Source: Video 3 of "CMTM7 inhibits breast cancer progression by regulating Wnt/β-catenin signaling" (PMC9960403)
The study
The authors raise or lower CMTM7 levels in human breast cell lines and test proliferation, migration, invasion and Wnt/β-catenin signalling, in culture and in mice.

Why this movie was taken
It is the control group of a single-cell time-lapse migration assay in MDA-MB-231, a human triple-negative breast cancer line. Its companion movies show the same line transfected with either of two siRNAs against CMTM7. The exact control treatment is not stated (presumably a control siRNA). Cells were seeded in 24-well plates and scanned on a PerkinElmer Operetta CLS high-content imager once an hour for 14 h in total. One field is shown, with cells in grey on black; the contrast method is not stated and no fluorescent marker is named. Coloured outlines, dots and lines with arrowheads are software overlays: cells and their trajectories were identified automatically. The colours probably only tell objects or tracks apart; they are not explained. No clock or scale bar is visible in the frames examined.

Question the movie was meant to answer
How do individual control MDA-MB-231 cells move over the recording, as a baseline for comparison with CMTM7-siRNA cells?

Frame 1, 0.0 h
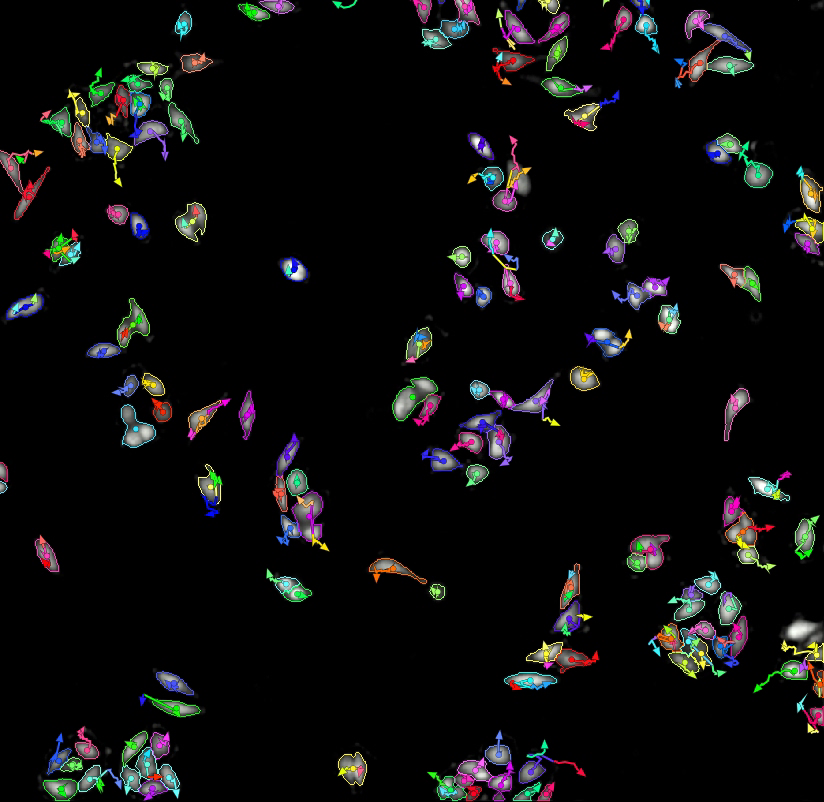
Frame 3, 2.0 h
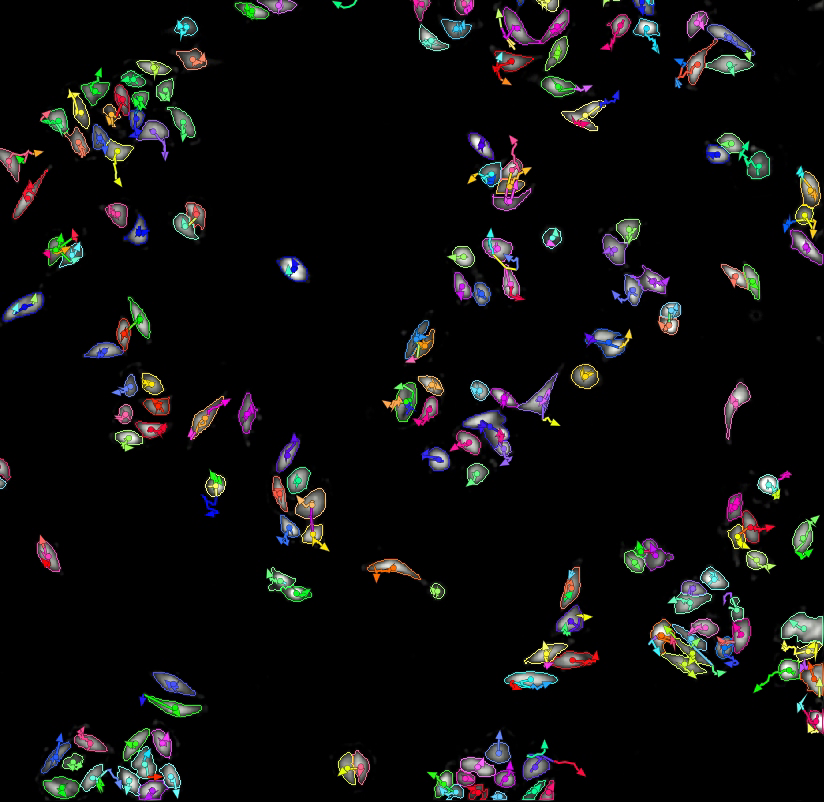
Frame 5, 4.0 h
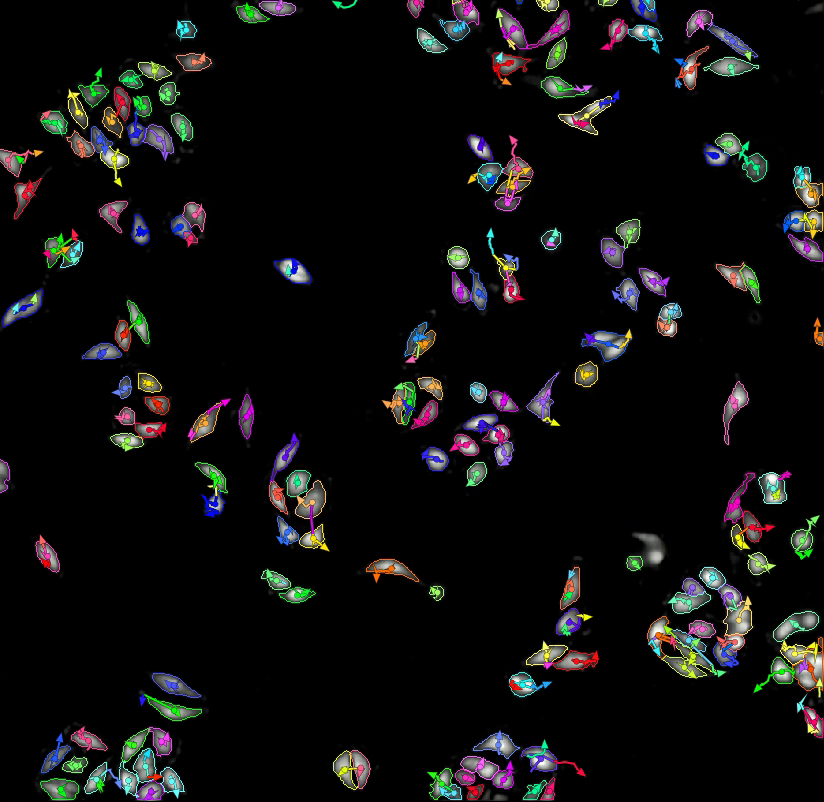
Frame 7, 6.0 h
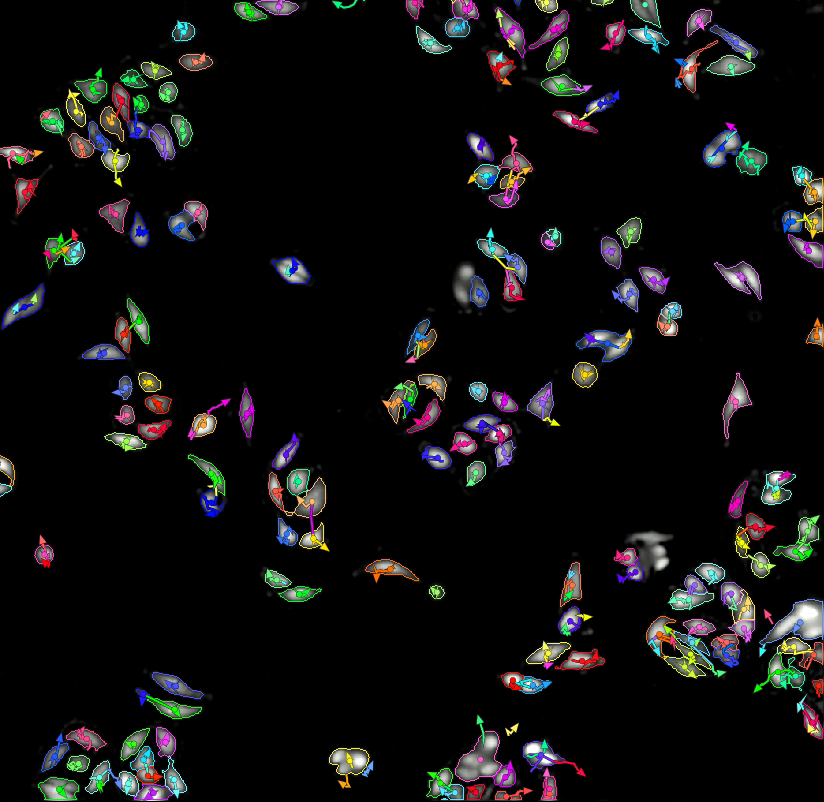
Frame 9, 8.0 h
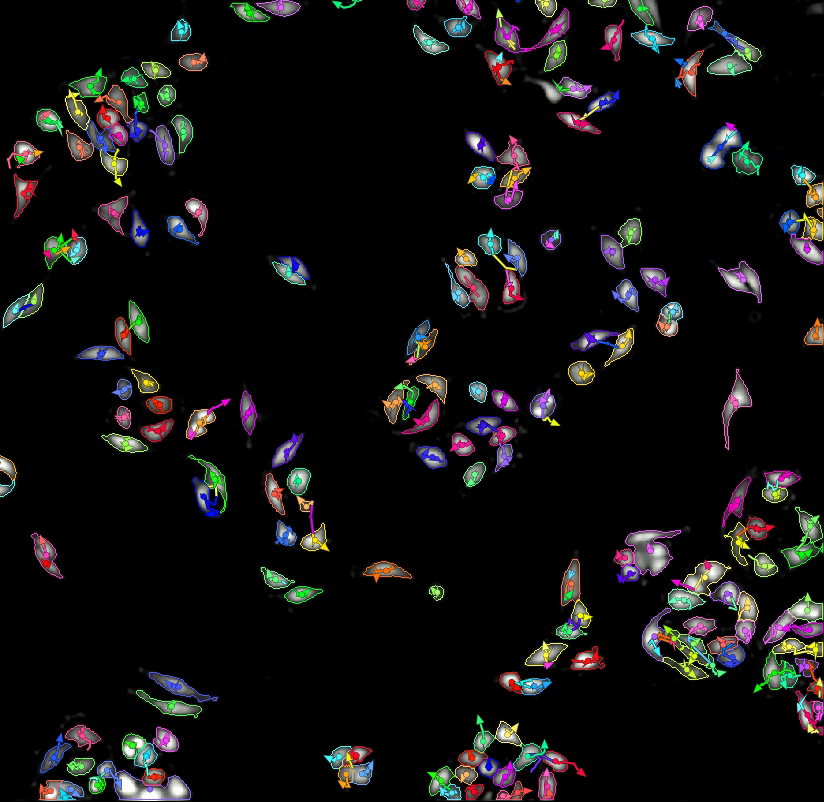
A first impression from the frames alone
Control cells of a line regarded as invasive barely translocate although they have free space. Seen: gaps and cluster outlines remain over 14 h; followed cells shift by a median of about a quarter of a body length (earlier count) and none exceeds one, although faster cells may have been lost. Known: MDA-MB-231 is generally treated as a motile, mesenchymal-like line. The low motion is hard to blame on a mislabelled frame interval, because rounding and cleavage usually take one to two frames, as expected for mitosis at hourly imaging. Inference: the cells may be in a low-motility state (transfection, serum, coating, recent plating) or trapped between protrusion and strong adhesion. A baseline near zero would let small changes in the siRNA fields look large.

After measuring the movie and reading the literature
Control invasive breast cancer cells barely travel
In one film of untreated-for-CMTM7 (control) cells from a breast cancer line regarded as invasive, 87 of 89 cells followed throughout ended within one body length of where they started after 14 hours; typical net travel is just as small in the siRNA films, but the siRNA cells move more per hour and a minority go far, for a reason one field per condition cannot show.

What cannot be decided comes first. There is one control field, 55 of its 144 starting cells could not be followed to the end, and the paper's plot for these films (Fig. S5G) could not be opened. The cause of what follows is therefore untested.

MDA-MB-231 is usually chosen because it moves. In this control film 87 of 89 cells followed for 14 h finish within one body length of their start; the median is 0.4 length. The 15 cells isolated throughout go no further, and distant empty ground stays empty. The first reader's figures were a little low, but the observation stands. Synthetic cells moved by known amounts were recovered, and a measure without tracking, hourly mask overlap, agrees (0.84, the highest of five films). Drift is negligible.

The low net travel is not special to the control. Median net displacement is the same in both siRNA films (14.3 and 12.8 against 13.3 px) and only slightly larger in the MCF-7 films; isolated siRNA cells even go less far. Small net displacement looks like a property of the whole experiment.

What does set the control apart is movement per hour: 3.3 px against 5.6 and 5.1 in the siRNA fields, with longer siRNA paths and more far travellers (beyond 33 px: 2/89 against 14/80 and 7/65). This holds at matched cell spacing and in 14 of 14 intervals, though local tiles overlap. The control is no faster than either MCF-7 field (3.8). Its cells are also larger and their count rises more, x1.45 against x1.11 and x1.27, which goes against the paper's claim that knockdown speeds proliferation and hints at a difference in sample state.

I rank sample or field state first (about 45%), a real CMTM7 effect second (about 30%; MDA-MB-231 has far more CMTM7 than MCF-7, Fig. 1I,J), then field variation and a wrong sample. Trapping by adhesion is not supported: motion is a slow random walk in every film. Nor does a near-zero baseline inflate net change, as there is no median net change.

That siRNA cells are faster is the paper's claim. Elsewhere MDA-MB-231 outran MCF-7 (PMC4049640), and altered path with similar net distance was seen after myoferlin loss (PMC3935829). The result is a modest caution about a baseline, not a discovery. Replicate controls, untransfected cells and line authentication would settle it.

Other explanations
(1) Real CMTM7 effect, about 30%: For: 2 of 2 siRNAs show higher steps; contrast persists at matched spacing; Fig. 1I,J show MDA-MB-231 with much more CMTM7 than MCF-7. Against: in the MCF-7 pair (one field each) my mean steps do not differ (3.78, 3.82); siRNA median net is unchanged; size and count growth also differ. (2) Wrong line or field (MCF-7-like cells), about 10%. For: step close to the MCF-7 films. Against: it is not either MCF-7 movie (mask correlation at most 0.09; Fig. 3G); shape classifiers were near chance on their own training data; net/path no longer separates the lines once bootstrapped; MCF-7 control is not clumped (1.04). (3) Ordinary field variation, about 12%: tile ranges overlap; one field each. (4) Tracking loss, drift or a wrong interval, about 3%: against are the synthetic recovery, tracking-free overlap and negligible drift; the 38% of starting cells not followed limit the net figures but not the overlap measure. (5) Hourly sampling lowers all apparent speeds, so it may explain slowness against published values but not differences between films.

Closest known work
Nearest, opened: PMC4049640, automated tracking of MCF-7 and MDA-MB-231; MDA-MB-231 faster (median 0.57 against 0.32 µm/min, 2-min frames). Here the control MDA-MB-231 field is not faster than MCF-7 (3.30 against 3.78 px/h, hourly); absolute values are not comparable. PMC3935829 (opened): myoferlin knockdown makes MDA-MB-231 less than half as fast and collective while Euclidean distance stays similar: the same dissociation seen here (path differs, net does not), but from another gene and in a wound assay. PMC4343191 (opened): more and less motile MDA-MB-231 cells coexist. PMC10929179 (opened): MDA-MB-231 on collagen among the fastest of six lines and among the least persistent. PMC7564475 (opened): tracking on collagen gel. Abstract only: PMC2656544 (cadherins make MDA-MB-231 aggregate), PMC8296627 (miR-182-5p/CMTM7). Left as new: only that in this study's one control field the pace is no higher than MCF-7, and that median net displacement is equal in control and siRNA fields.

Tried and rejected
Dropped after checking: 'control paths are straighter than siRNA paths'. A check gave 0.40 against 0.25-0.28, but per-cell medians from a check are 0.33 [0.25-0.41] against 0.28 [0.23-0.35] and 0.29 [0.22-0.34], overlapping. Dropped: 'shares MCF-7 clumping'; only the overexpressing field is clumped (0.83), MCF-7 control is 1.04. Dropped: 'isolated control cells are slower by net distance'; isolated siRNA cells have lower net. Rejected: drift, repeated frames; loss of a large fast population (synthetic and overlap); local spacing as sole cause of the step contrast; copy of an MCF-7 movie; confinement (MSD exponent near 1). Uninformative: shape classifier. The 35 px gate inflates net in dense fields (MCF-7 17.8 to 26.4 px).

